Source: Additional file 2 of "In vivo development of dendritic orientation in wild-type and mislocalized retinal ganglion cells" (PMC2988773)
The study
The authors image single retinal ganglion cells (RGCs) in the eyes of living, anaesthetised zebrafish embryos to learn how their dendrites come to be arranged during development, and compare normally placed RGCs with misplaced ones in a mutant.

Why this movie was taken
It is the second example of a single RGC followed through early dendrite development, in an embryo not described as mutant. The cell transiently expresses ath5:gap-gfp, a membrane-targeted GFP that outlines the cell body and fine processes (greyscale, single panel). Apical (towards the outer limiting membrane) is up; basal (towards the inner limiting membrane) is down. Labelled RGCs also have an axon, which is not marked in the frames; the paper calls all other neurites dendrites. Imaging began at 48 h post-fertilization, at uneven 10- to 40-minute intervals, with the last image 2 h after the one before. About 18 distinct images are each held for many frames. No clock or scale bar; the fainter second object is not identified.

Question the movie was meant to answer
How do the number, position and direction of the cell's processes change, if at all, over several hours?

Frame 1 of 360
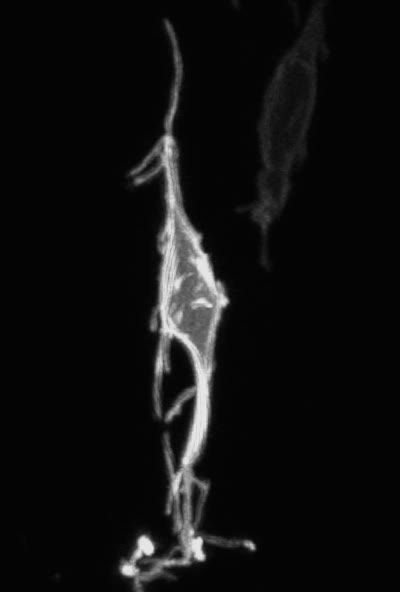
The retinal ganglion cell (RGC) is the retina's output neuron. Its axon normally grows basally and runs along the inner limiting membrane toward the optic nerve, while its mature dendrites meet bipolar and amacrine partners in the inner plexiform layer, on its apical side. Dendritic orientation is therefore an anatomical need, but how a young cell achieves it is unclear: it could send neurites toward the target from the outset, or extend them in several directions and retract those that are misplaced. Following one cell repeatedly can separate these, because membrane-targeted GFP reveals even thin, short-lived neurites.

At 48 h the cell is still strongly apicobasally polarised but already branched. Its spindle-shaped body tapers apically into a slender process with two short side branches, and basally into a thick trunk. Thinner neurites leave the body's basal side and the trunk, and the trunk divides into a tuft with bright swellings, perhaps growth-cone-like or varicose endings. The axon probably lies among these basal branches, but one image cannot identify it. Neurites are thus not confined to the apical side. Bright patches within the body are probably Golgi or endosomal membrane, or folds of the cell surface. The fainter neighbour resembles another elongated retinal cell, but its identity is unknown.

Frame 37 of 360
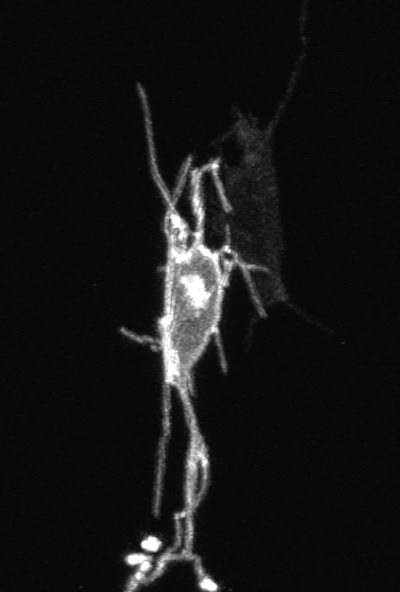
The RGC is giving up its simple apicobasal shape and becoming multipolar. Within two imaging intervals (about 20 to 80 minutes), the single apical taper shortens into a blunt apical end bearing several neurites, one bent back basally. Branched neurites also emerge beside the body, so new growth is not aimed only at the future inner plexiform layer. Probably the apical process is partly resorbed while local actin protrusion and microtubule entry build replacements; whether the longest apical neurite is its remnant cannot be told.

Basally, the trunk is thinner and the tuft's long side branch has given way to a shorter one bent basally, but the bright-ended tuft and a long basal neurite from the body's flank persist. Turnover thus coexists with a more stable basal framework, which may include the axon. Internal membrane now forms one cluster in the apical half, perhaps gathered Golgi. The neighbour lies closer and more basal, consistent with basal translocation, though tissue shift or projection could contribute.

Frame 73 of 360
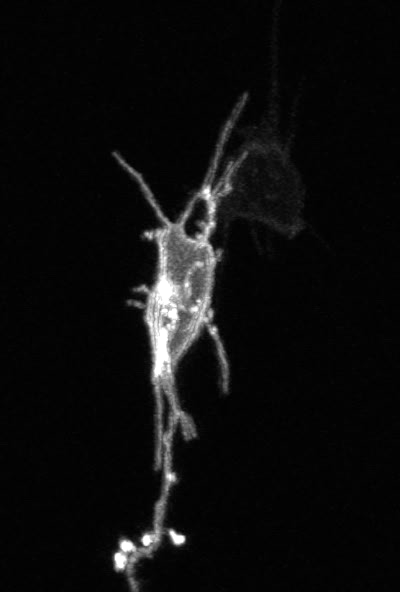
The RGC is testing many directions and withdrawing most of what it sends out. Over two more imaging intervals, a basal neurite on one flank grew from a short process almost to the tuft, then shortened again, while branched lateral neurites came and went, leaving mostly stubs. On the opposite flank, the long basal neurite I called persistent shrank to a stub before a long one reappeared there, so it is better read as dynamic. Such reversals probably reflect actin-driven extension that is not stabilised by microtubules or adhesion.

Apically, several short neurites give way to fewer, longer ones, but basal neurites remain, so the cell has not committed to one direction. Only the trunk and its bright-ended tuft endure throughout, making this the likeliest axon route. The internal membrane has spread into the basal half, so its apical clustering was transient. The neighbour rounds up and its basal end withdraws apically, weakening the earlier suggestion of steady basal translocation.

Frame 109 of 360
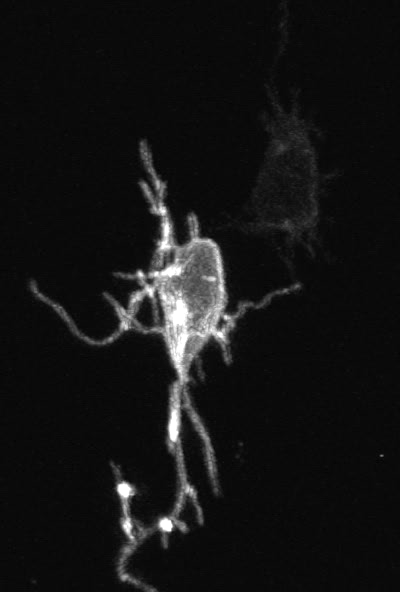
The RGC is still exploring, and its longest neurites now extend sideways. Over two more imaging intervals the apical neurites near the neighbour shortened and then disappeared, leaving one branched apical neurite on the opposite side and a stub. A neurite hanging basally from one flank gave way to a branched lateral arbor with a long, curved arm, and a thin, wavy neurite now extends from the other flank. Several neurites fanning from the trunk were reduced to one long one. Loss on one side alongside growth on another suggests local control of each neurite, perhaps with competition for membrane or cytoskeleton.

Basally, I overstated the tuft's stability: it has fewer bright swellings and a new apically directed side branch, so the process continuing basally beyond it is the better axon candidate. The bright thickening in the upper trunk may be membrane cargo or an overlapping neurite. The neighbour extended basally, then withdrew apically again, bearing short processes of its own as it did earlier.

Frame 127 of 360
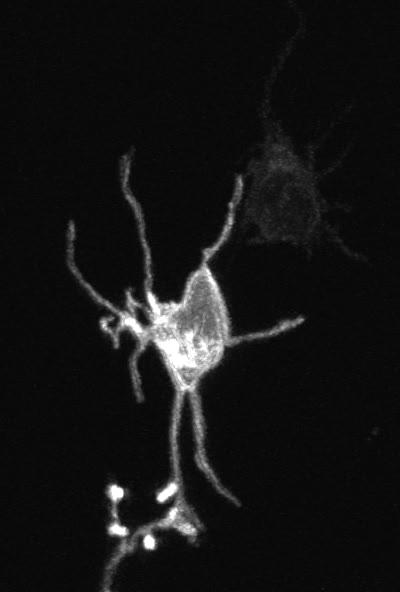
The RGC is redirecting its long neurites, several of which now point apically, but its arbor as a whole has no single direction. In one imaging interval (10 to 40 minutes), the apical stub is replaced by a long neurite reaching toward the neighbour, and the body tapers into its base, as if cytoplasm or tension were drawn there. The branched apical neurite becomes an almost unbranched shaft. The tangled lateral arbor now radiates from one thick stem, with a long apically curving branch, a short basal one and small curled twigs; on the other flank, the wavy neurite straightens and loses its side twigs.

This looks like pruning, but the flat view hides much of the arbor: in a companion three-dimensional view of this cell in the same arrangement, dated 51 h, about 20 or more dendritic tips are marked around the body, many of them short, and its authors call the arbor unbiased. They mark the long basal neurite beside the trunk as a dendrite but not the trunk's own basal process, which supports that process as the axon. The thickening in the trunk has gone. Several bright bodies lie beside the broadened tuft, some partly clear of the process, so they may not all be its swellings. Internal membrane is now gathered basally, away from the new apical growth.

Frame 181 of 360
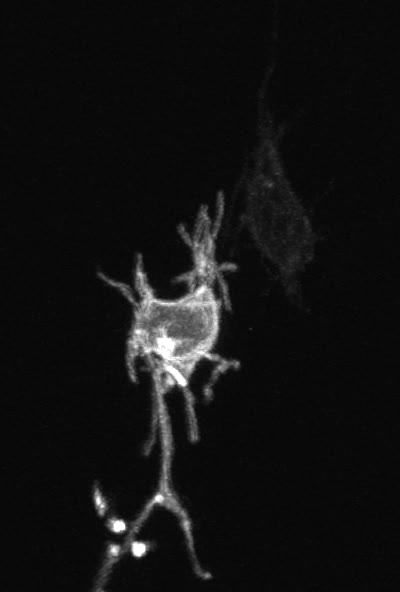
The RGC is cycling through bursts of neurite growth and collapse rather than building on its long neurites. Over three imaging intervals (30 to 120 minutes), the long flank neurites gave way to a crowd of short ones, with visible tips roughly doubling, and these then collapsed on one flank into a compact, bright mass before a few reappeared. Length alone therefore did not predict survival, perhaps because these neurites had not gained stable microtubules or adhesion.

The apical neurite facing the neighbour first shrank to a small tuft, and a thicker stem bearing many short branches now rises there. Repeated growth at this site suggests a favoured apical corner, perhaps with locally high actin assembly, but basal and lateral neurites still coexist with it. The opposite flank briefly carried a long forked neurite, now shortened.

The trunk and one basal continuation persist, strengthening the axon candidate, while its other branch has extended basally into a long, thin process. A bright trunk swelling came and went. The internal membrane remains mainly basal, so renewed apical growth does not require its visible apical clustering. The neighbour has become spindle-shaped again.

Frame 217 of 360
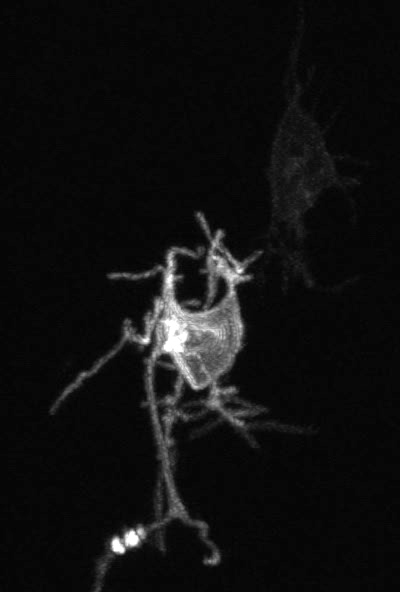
The RGC is rebuilding its arbor at both apical corners, so the single favoured corner I proposed earlier now looks too narrow. Over two imaging intervals (about 20 to 80 minutes), the bushy stem facing the neighbour resolves into a few longer, bent neurites. The opposite corner sends out a thick neurite that arches across the cell's apical side, then shortens and bears a straight side branch. The body is drawn into both bases, probably by tension or cytoplasmic flow.

Growth is still not apically restricted: one flank extends a long basally slanting neurite, and a lateral neurite beneath the body gives way to a branched fan. Probably local actin bursts keep starting sites that are not yet stabilised.

The trunk and axon candidate persist, while the other basal branch kinks and curls back. Internal membrane gathers on the flank beside the trunk; the fine concentric lines are probably stacked optical-section outlines, not organelles. The neighbour briefly extends long lateral neurites, then lies more apically.

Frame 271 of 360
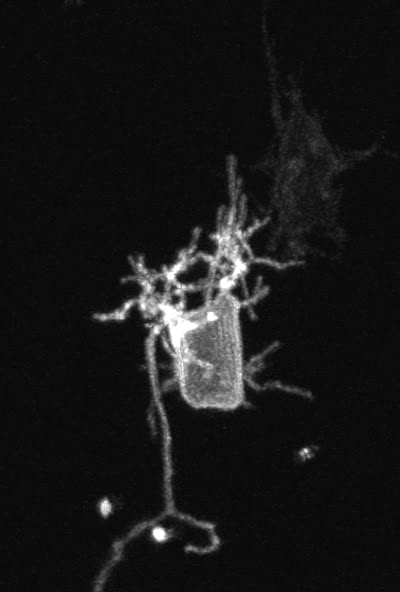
The RGC is shifting its arbor apically, by losing basal neurites while adding branches on the side facing the future inner plexiform layer. Over three imaging intervals (30 to 120 minutes), long neurites first spread from the body's basal end, then mostly disappeared. Both apical corners meanwhile branched into dense arbors that now nearly meet across the cell's apical side, so the share of visible neurite length at or beyond the body's apical end rises from roughly 40% to 75%. This is the clearest bias so far, probably combining basal retraction with favoured apical branching, but a few basal and lateral neurites remain and earlier biases reversed.

The body elongates basally past the base of the trunk, so the axon candidate now leaves near an apical corner and bends basally, with its basal fork intact and in the same place. Internal membrane gathers at that corner, perhaps supplying the arbor.

The bright basal bodies now lie apart from the smooth processes, and one lies well away from the cell, so at least some are probably separate cells, debris or shed fragments rather than swellings. The neighbour rounds up, then becomes irregular and branched.

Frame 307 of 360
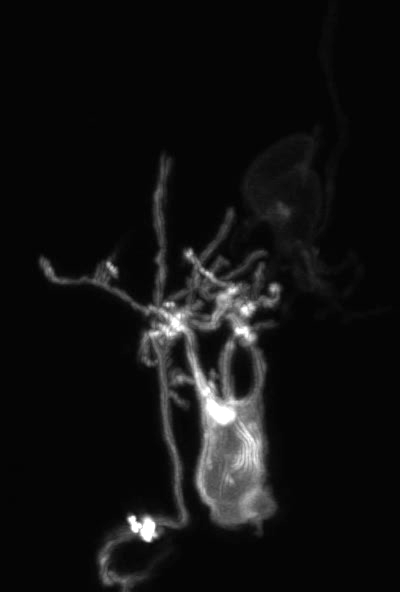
The RGC is separating its cell body from its dendritic arbor, completing an apical bias that growth had already begun. In the first, short interval (10 to 40 minutes), long apical and lateral neurites, one slanting basally, shot out from around the apical corners while the flat-bottomed body stayed in place. Across the following 2 h gap the body shifted basally by about its own length, yet the arbor and the axon candidate's basal bend stayed put, and the corners were drawn into stalks, two of which enclose a gap. Probably the arbor is anchored by adhesion near the forming inner plexiform layer while the body moves or is pushed basally; its speed and path are unseen. Dendrites would thus become apical partly because the body leaves them behind, as well as by selective growth. Displaced amacrine cells in zebrafish similarly flatten basally, shift basally and form a bushy apical arbor, often on a stalk (PMC4529032).

The body's flanks are now almost bare, leaving a basal bulge and stub. Internal membrane packs at the base of one stalk, consistent with Golgi supplying that dendrite. The axon candidate now appears to arise from the arbor rather than the body. Its curled fork branch shortened and vanished, favouring the other as the axon, whose distal part now bends in a hook. The neighbour rounds up, keeping a thin apical process and a basal tuft.

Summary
The RGC builds its arbor by repeated exploration and withdrawal, gains an apical bias by selective loss and branching, and then sharpens it as its body shifts basally. Intervals are uneven, so times are ranges; a companion view dated 51 h matches frame 127, placing it about 3 h after the start. At 48 h the cell is apicobasally polarised, with one apical process and a branched basal trunk. By frame 73 (about 1-2.5 h) it is multipolar, and through frame 217 (about 4-6 h) apical, lateral and basal neurites come and go, probably as actin-driven protrusions that are rarely stabilised. Several apparent biases reverse. Only the trunk and one basal continuation, the likely axon, persist.

By frame 271 (about 4-8 h) the cell has lost most basal neurites while both apical corners branch densely. In the final image (frame 307, about 6.5-11 h), after the 2 h gap, its body lies about one body length farther basal, joined to the arbor by stalks. The inner plexiform layer is unmarked, so its position is inferred.

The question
Number, position and direction all change. The cell starts with one apical process and several basal branches (frame 1), extends neurites in nearly all directions (73, 127, 217), and ends with a dense arbor apical to its body and almost bare flanks (307). Visible tips rise from about 8 to more than 20, but with reversals. The share of visible neurite length at or beyond the body's apical end is roughly 40% at 217, 75% at 271 and 95% at 307. Most of the bias therefore precedes the body's shift, which adds to it.

The movie answers clearly that neurites are dynamic and not apically restricted from the start. It answers only partly how orientation arises: it shows one cell with no axon or layer marker. Flattening also hides neurites: about 20 or more tips are marked in the three-dimensional view at 51 h, about twice those visible here. That view marks no dendritic tip on the trunk's basal process, supporting it as the axon. Whether the final arrangement lasts is unknown.

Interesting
1. The body moves basally past its arbor (271, 307). Anchored dendrites might become more apical because the soma leaves them behind. The relative shift is fairly certain; anchoring is a guess. Displaced amacrine cells also flatten, shift basally and form an apical arbor, often stalked (PMC4529032), so the two cell types may share a mechanism. Frequent imaging with nuclear and inner plexiform layer markers, plus severing stalks or blocking myosin locally, would test it.

2. The likely axon leaves the body's basal side early (127), near an apical corner later (271) and apparently from the arbor's base at the end (307). The cell may become one with an axon arising from a dendrite, perhaps only temporarily. The study's other single-cell movie keeps its axon at the basal pole, so this is not universal. Confidence is moderate because processes could overlap in projection. Axonal and initial-segment markers with three-dimensional reconstruction would test it.

3. The internal membrane cluster moves repeatedly, lying basally at 127 and at a stalk's base at 307. Golgi may supply the surviving dendrite, but apical growth also occurred without nearby clustering, so confidence is low. Golgi and centrosome markers would show whether arrival precedes stabilisation; mispositioning Golgi would test causality.

